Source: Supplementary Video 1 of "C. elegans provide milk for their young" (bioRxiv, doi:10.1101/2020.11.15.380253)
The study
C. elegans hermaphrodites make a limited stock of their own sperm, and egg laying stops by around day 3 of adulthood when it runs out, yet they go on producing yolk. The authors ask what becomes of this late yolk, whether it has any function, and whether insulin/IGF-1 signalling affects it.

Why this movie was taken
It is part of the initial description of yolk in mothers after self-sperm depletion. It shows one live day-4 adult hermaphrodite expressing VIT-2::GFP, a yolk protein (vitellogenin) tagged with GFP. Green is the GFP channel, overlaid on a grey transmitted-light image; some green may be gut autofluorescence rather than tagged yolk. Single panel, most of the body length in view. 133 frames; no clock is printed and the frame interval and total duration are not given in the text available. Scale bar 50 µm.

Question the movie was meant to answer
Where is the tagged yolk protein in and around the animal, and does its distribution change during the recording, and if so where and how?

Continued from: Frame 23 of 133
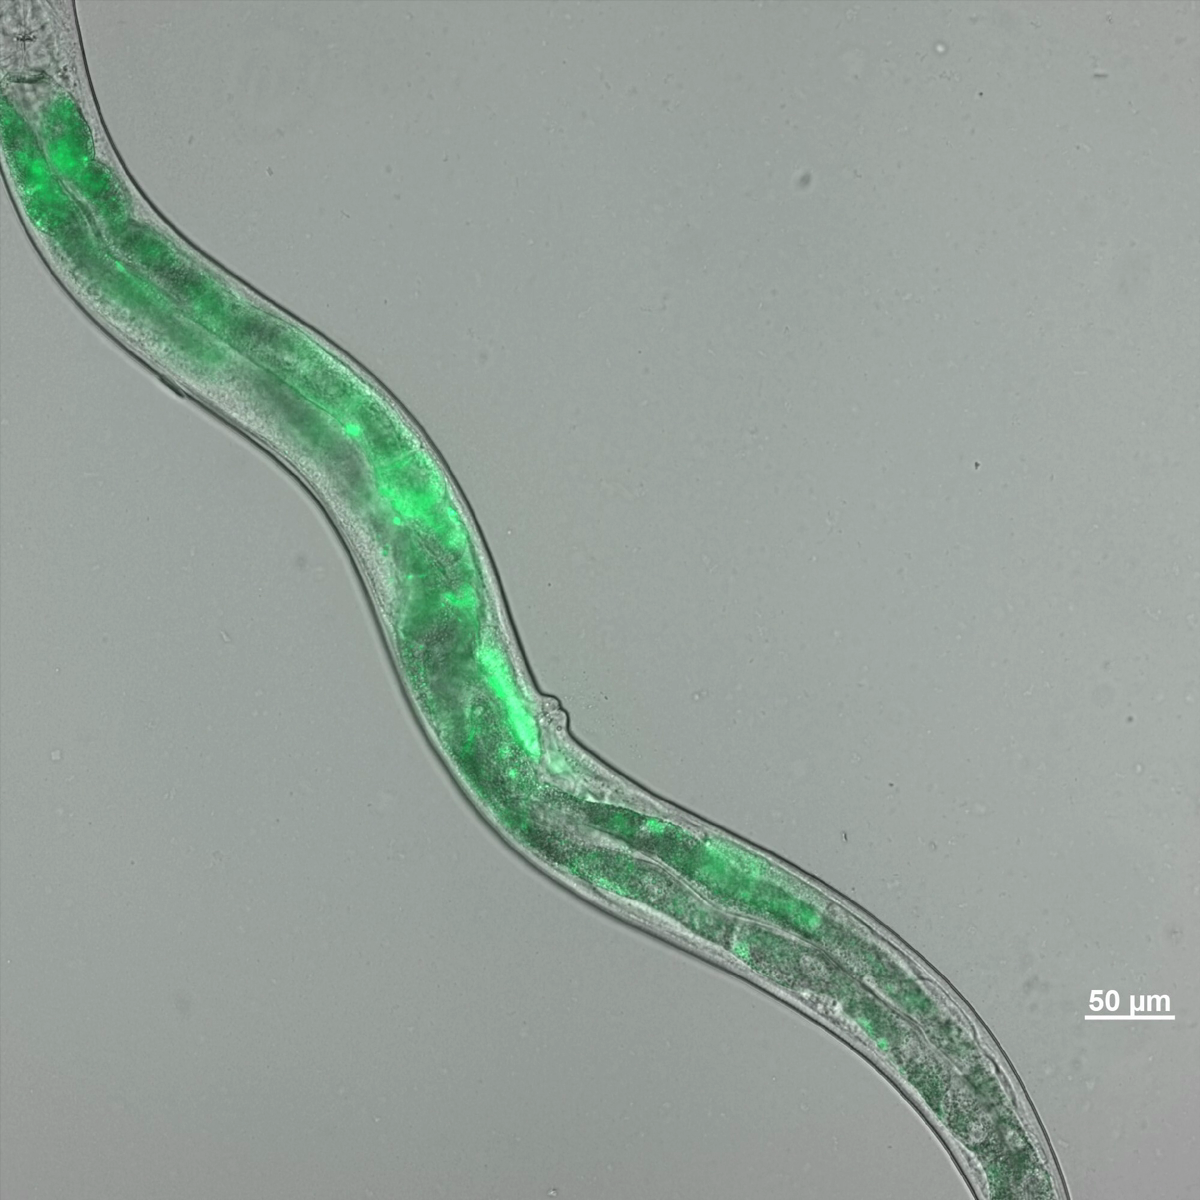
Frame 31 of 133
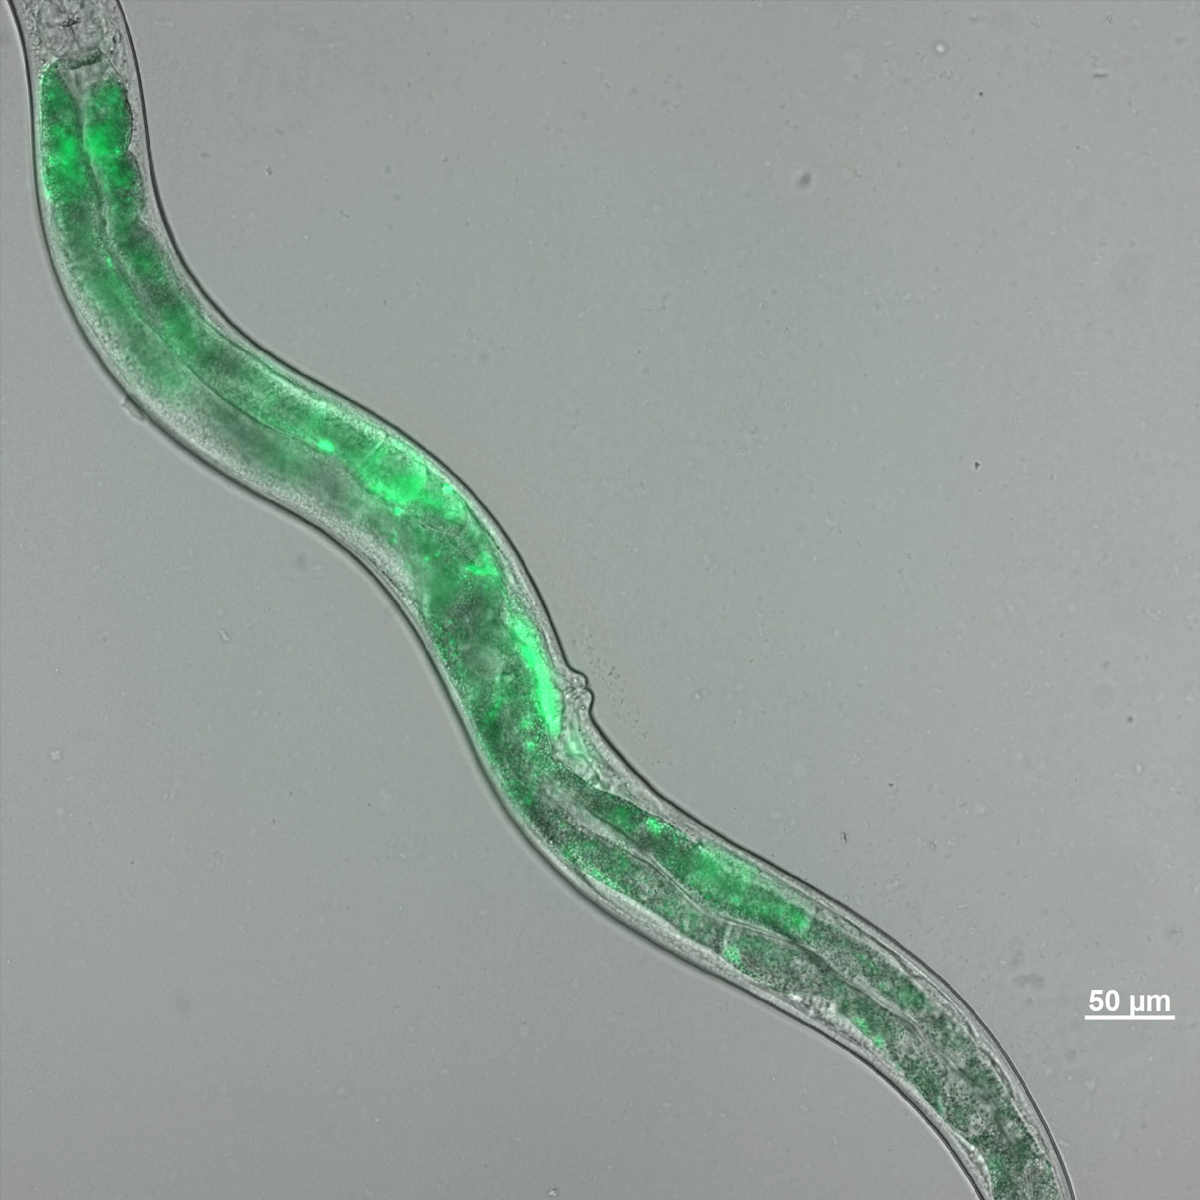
The mother keeps the rest of her yolk inside while a slow body wave reshapes the tissue around it. Her anterior body swings gradually toward the ventral side, and the neighbouring dorsal-side bend tightens ahead of the vulva, so dorsal and ventral body-wall muscles are shortening in adjacent segments. The VIT-2::GFP pool rides along with the vulva at about the same length and brightness. Its front end only becomes a little more uneven, which probably reflects folding or tilting rather than loss.

No new labelled puff appears outside. The few unlabelled-looking grains near the lips could be residue from the earlier venting, but that is uncertain. Release therefore looks episodic, since bending continues without it.

Farther forward, the bright oocyte-like block takes on a rounder outline, and a fine boundary separates it from the dimmer block ahead. That supports separate, membrane-bound oocytes holding yolk, as opposed to one continuous free pool, and none is seen advancing toward the uterus.

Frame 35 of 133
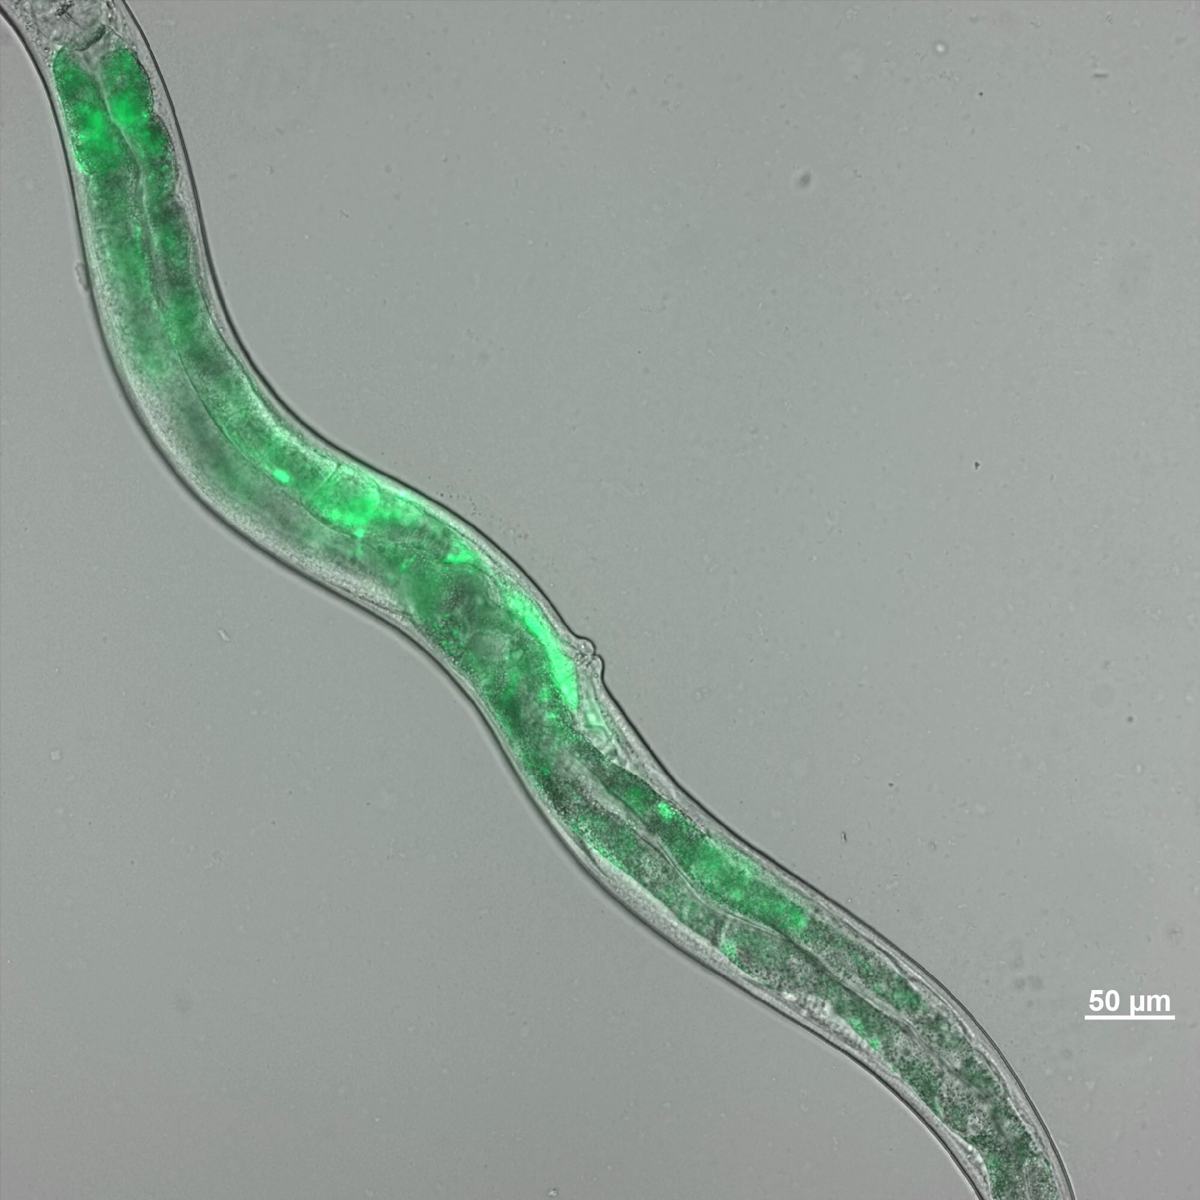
The mother's body-wall muscles are passing a bend tailward through her midbody, and her remaining yolk stays inside. The dorsal bend, centred on the oocyte-like block earlier, moves step by step toward the vulva, and the ventral bend ahead of it follows, while the posterior body stays nearly still. Successive segments are shortening in turn, as in the wave that drives forward crawling.

The VIT-2::GFP pool rides with the vulva and keeps its brightness. Its front becomes longer, thinner and grainier, and the wedge ahead of it is drawn out along the body. Both probably reflect stretching on the outer side of the bend, though rotation could contribute. The lips look closed, with no fresh puff.

The oocyte-like block keeps its rounded boundary, but a bright rim at its rear edge and irregular patches behind it become more distinct. This may be yolk lying outside the oocytes, although a focus change could reveal it equally well.

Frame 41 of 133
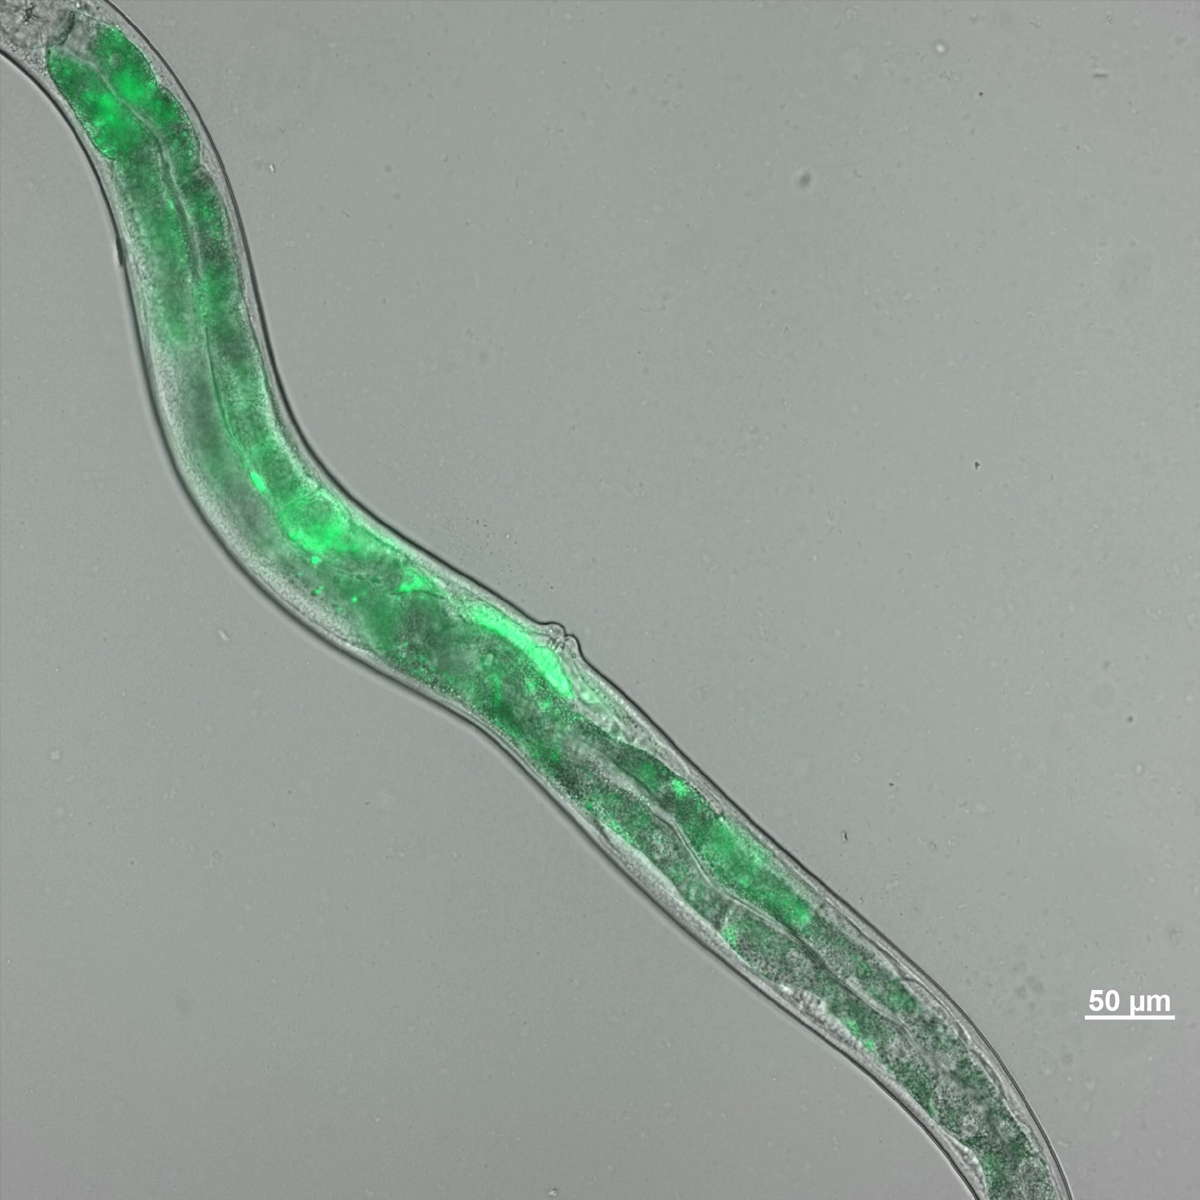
The mother keeps her yolk inside as the body wave continues tailward. Her dorsal bend runs on from the front of the uterine pool to just behind the vulval lips, sharpest at the vulva about midway through the interval, while ventral body-wall muscles hold the following bend near the oocyte-like block; the posterior body barely moves. Once the bend has passed, the VIT-2::GFP pool relaxes from a thin arc into a slightly broader band of similar brightness, and the wedge ahead of it shortens again. That reversal supports my earlier reading of stretching rather than yolk loss. The lips look closed, with no fresh puff, so release remains limited to the one episode seen so far.

The oocyte-like block keeps its rounded outline as the body bends around it. Its bright rear edge persists, making a passing focus change less likely, though yolk outside the oocyte and yolk at its cortex would look alike here. Small separate bright dots stand out more clearly behind it. They are probably droplets of yolk in the body cavity or around the gonad, but tissue rotation could have brought them into focus.

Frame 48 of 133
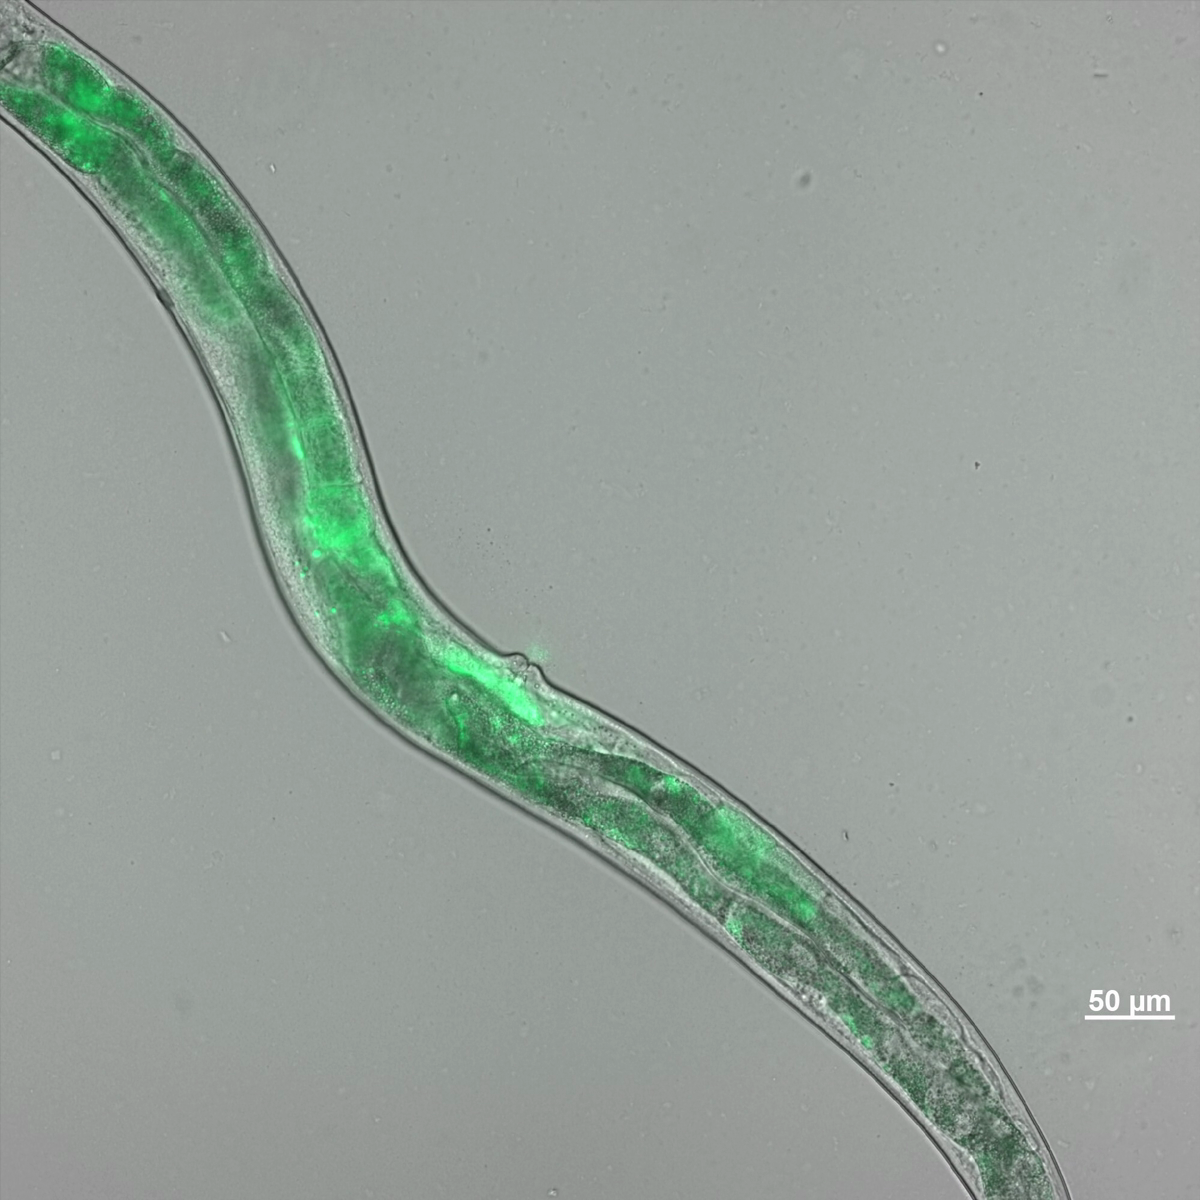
The mother vents yolk a second time. A VIT-2::GFP puff is already labelled when it first stands at the vulval lips at frame 46, then spreads into a paler, grainy haze over the next frames. Like the first, it has no shell or outline, so it is free yolk, not an egg; it is also fainter and smaller. Release is therefore repeated, in small pulses.

The puff comes at the same moment of the body wave as before: the tailward wave is turning the vulva from a dorsal into a ventral bend, which is still far from its sharpest. Two puffs at one phase suggest release is timed to locomotion, though two events are few. In egg laying, vulval muscle activity is known to be phased with body bends, and contractions that expel eggs begin before full ventral contraction (PMC5142809), so a brief vulval muscle contraction is probably the gate, though no opening is resolved.

Most of the pool stays bright beside the lips, so each pulse spends little of it. Farther forward, straight boundaries ahead of the oocyte-like block sharpen, fitting stacked oocytes that keep their own yolk.

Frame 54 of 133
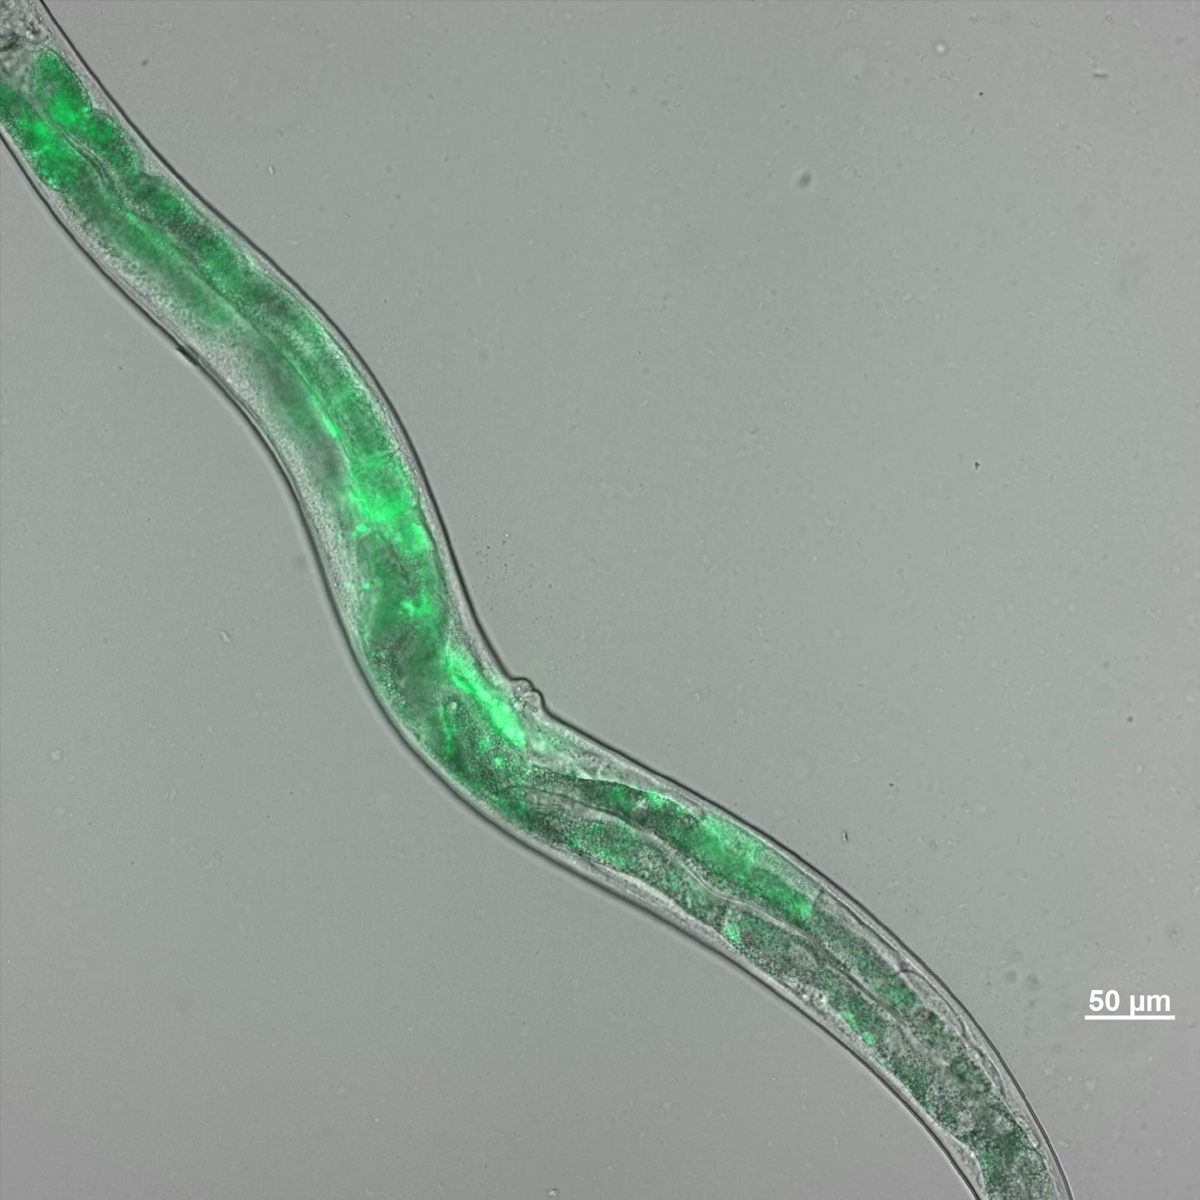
The mother's second venting ends as quickly as the first, and the released yolk disperses. The VIT-2::GFP haze outside the vulva pales over the first two or three frames and is then essentially gone, with no fresh puff behind it. Body-wall muscles keep the vulva on the inner side of the ventral bend throughout, so both pulses stopped while that posture continued. Bending may favour release, but something briefer must gate it, probably a vulval muscle twitch, which is still not resolved.

The pool beside the lips stays bright, but its front narrows and frays into thin strands as the bend travels tailward. A similar narrowing after the first puff reversed, so folding or compression of the uterus is likelier than major loss, although a small loss would be hard to see.

Farther forward, a bright patch behind the oocyte-like block becomes a distinct clump along the ventral side, probably yolk outside the oocyte reshaped by bending, though tissue rotation could also expose it.

